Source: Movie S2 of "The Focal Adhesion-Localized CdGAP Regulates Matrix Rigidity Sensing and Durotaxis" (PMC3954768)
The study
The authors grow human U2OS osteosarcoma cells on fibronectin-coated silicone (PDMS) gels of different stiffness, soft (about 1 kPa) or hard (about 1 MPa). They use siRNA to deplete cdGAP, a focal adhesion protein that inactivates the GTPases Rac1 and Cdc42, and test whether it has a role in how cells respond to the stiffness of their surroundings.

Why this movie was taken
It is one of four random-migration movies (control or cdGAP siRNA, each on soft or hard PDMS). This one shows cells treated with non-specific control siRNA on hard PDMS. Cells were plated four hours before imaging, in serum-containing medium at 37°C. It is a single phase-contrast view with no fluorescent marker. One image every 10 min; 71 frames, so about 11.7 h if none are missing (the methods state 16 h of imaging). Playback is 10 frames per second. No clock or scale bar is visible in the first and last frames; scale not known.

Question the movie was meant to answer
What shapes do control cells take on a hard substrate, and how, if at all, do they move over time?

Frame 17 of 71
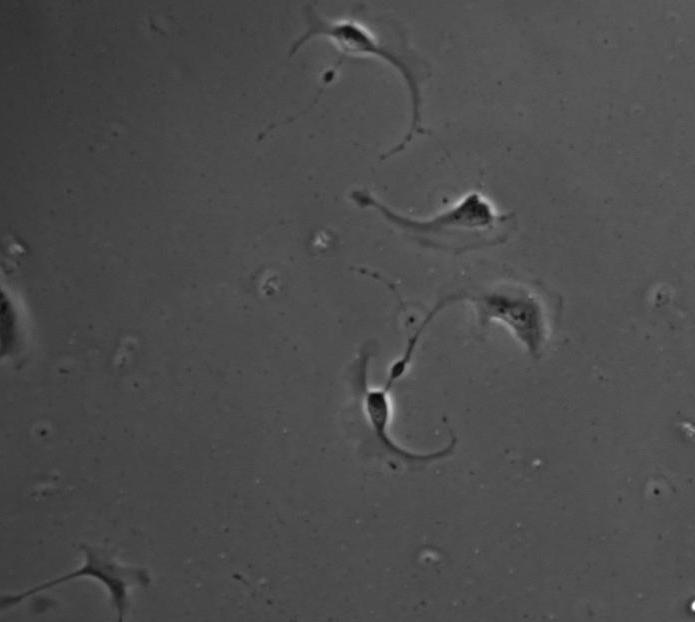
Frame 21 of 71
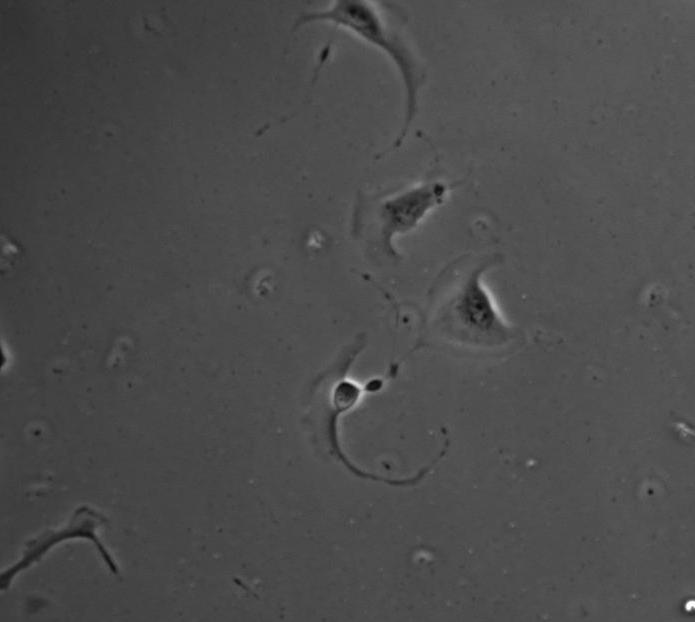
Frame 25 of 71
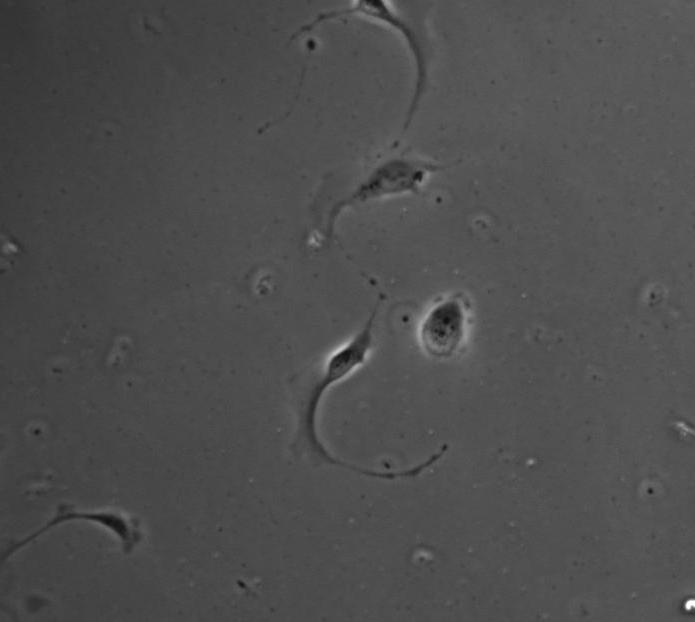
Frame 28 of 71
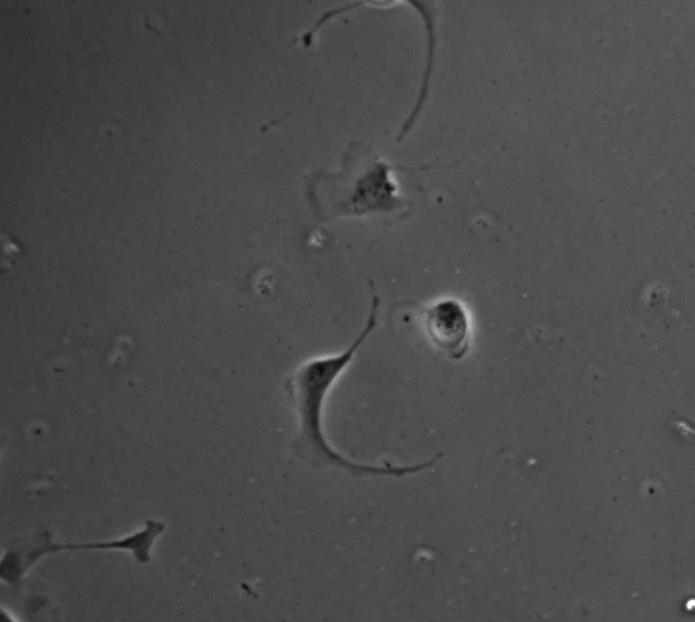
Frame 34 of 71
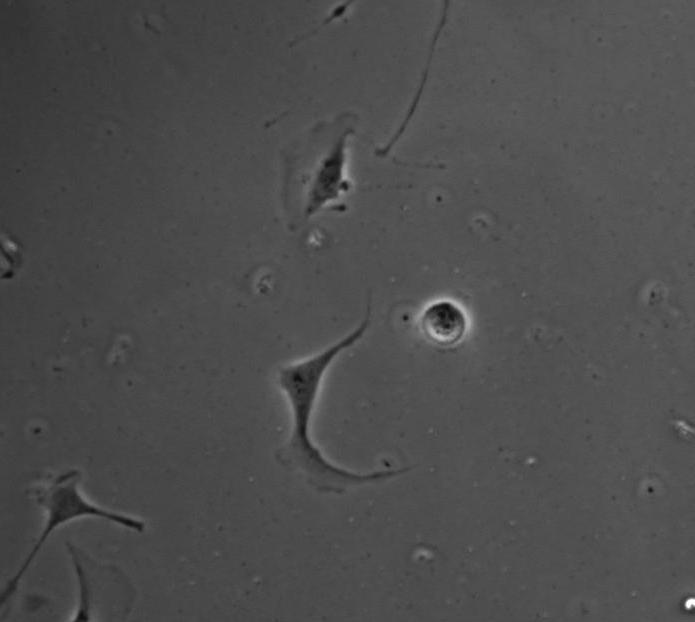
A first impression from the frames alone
A second cell appears to engage the strand shed by the spindle, briefly linking the two cells. Seen: at frame 21 the strand ends free in the gap between cells. At frame 23 the upright cell's new lower arm reaches that end. At frame 25 a beaded thread runs from this arm to the spindle's new tapered arm. By frame 27 the upright cell's arm is gone, and so is the upper part of the strand, while a bead remains at the spindle's tip. Inference: the upright cell may have stuck to another cell's retraction strand and pulled on it, or taken up part of it, and may have mechanically linked the two cells for about 20 minutes. Earlier notes treat the strand as used only by the spindle. Established: cells can contact and take up retraction-fibre material from other cells, but phase contrast cannot show uptake here.

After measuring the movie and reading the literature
Two cells joined by tails, then separate
Two crawling cancer cells appear joined by their thin tails for about 100 minutes and come apart as one of them rounds up, but the beaded thread seen afterwards runs along the first cell's own trail and does not link the two cells.

Adhesion, load and uptake could not be tested in these unlabelled images, and the line tests tried did not cleanly separate linked from unlinked frames. What follows rests on zoomed images of one pair of cells.

The contact is older than the first reader reported. The upright cell's left arm first touches the spindle's long upper process at about frames 7-10. As that process retracts it lays down a beaded strand, and from frame 13 arm, strand and spindle meet in a Y. The junction stays joined while it is drawn about 35 px towards the spindle by frame 23. At frame 21 the strand is not free-ended: a faint line connects its bead to a dark knob that also meets the upright cell. The apparent link lasts about 100 minutes, perhaps 160, not 20.

It is lost between frames 23 and 24. By frame 25 the upright cell is armless and rounded; it is fully round at 36-37 and divides at 38-39. The thread at frame 25, the heart of the claim, runs from the spindle's own older bead to its new tip, and the spindle then extends along it. The proposed link comes after the real one had gone. By the line test alone, frame 25 (p=0.033) is no different from the visibly linked frame 19 (p=0.033), probably because of halos, so this correction is visual.

Was it mechanical? The strand shifts about 16 px towards the spindle in the frame of separation, while a stationary particle does not move. The spindle was moving too, so load is inferred. Was anything taken up? A knob at the junction is matched by one on the upright cell after separation, but its darkness falls from 2296 to 977 and it may be that cell's own tail tip.

Of four other movies opened, one (S3) clearly shows two cells joined by thin threads as they move apart, for nearly two hours. In S4 a cell stays against a neighbour's process, but the long tether there seems to belong to one cell. S1 and S9 are unclear. S3 is cdGAP-depleted, so the link is not confined to control cells; no wider rate is claimed.

The keyword search of the paper found no discussion of contacts, and Figures 1 and S1 do not show them. The nearest known result is the membrane bridge left when touching cells separate, reviewed together with U2OS nanotube work; engulfment of migrasomes and tension and recoil in collisions are also known. I judge this an ordinary new case of low interest.

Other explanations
(a) Passive overlap without adhesion (about 20%): phase contrast cannot exclude it; against it, the junction stays joined for about 10 frames while moving from about (405,338) to (394,372).
(b) Upright cell carries away a spindle-derived bead (about 10%, compatible with the best explanation): for, a knob at the junction, seemingly formed on the retracting spindle process at 14-16, is matched at 24 by a knob on the upright cell's corner; against, integrated darkness falls from 2296 to 977, it may be that cell's own tail tip, and the spindle may have absorbed the bead.
(c) First reader's thread joining both cells at frame 25 (about 5%): by eye the upright cell has no arm and a gap separates it from the thread; the line test alone does not exclude it.
(d) Tunnelling nanotube or cytoplasmic bridge (about 5%): not testable without a marker.
(e) Drift or frame artefact: rejected, stationary particle fixed.

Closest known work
Nearest: PMC13237313 (passages read), review of tunnelling nanotubes: touching cells move apart leaving membrane bridges ('dislodgement'); U2OS is one of the cell lines used. Same: thin link between U2OS cells. Differs: no continuity or transfer shown here. What is left as new: only one more unlabelled example, ending as one partner rounds before division.
PMC8026638 (passages read): intact migrasomes on retraction fibres frequently engulfed by surrounding cells; uptake not shown here.
PMC11473597 (passages read): review saying the same.
PMC4398973 (passages read): colliding Drosophila hemocytes form a transient cell-cell adhesion with tension and recoil; lamellae, not tails.
PMC10165398 (passages read): mitotic and detachment rounding leave retraction fibres.
PMC9950420, PMC10397319: abstracts only, migrasome formation.

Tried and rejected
Whole-frame phase correlation for drift gave spurious jumps; replaced by the stationary particle. Three line tests did not cleanly separate linked from unlinked frames and are not used as proof. Knob darkness could not decide ownership. A causal link between loss of contact and rounding was dropped: one event, 10 min sampling. The S4 tether was first counted as a repeat and withdrawn because it seems to belong to one cell's own process.

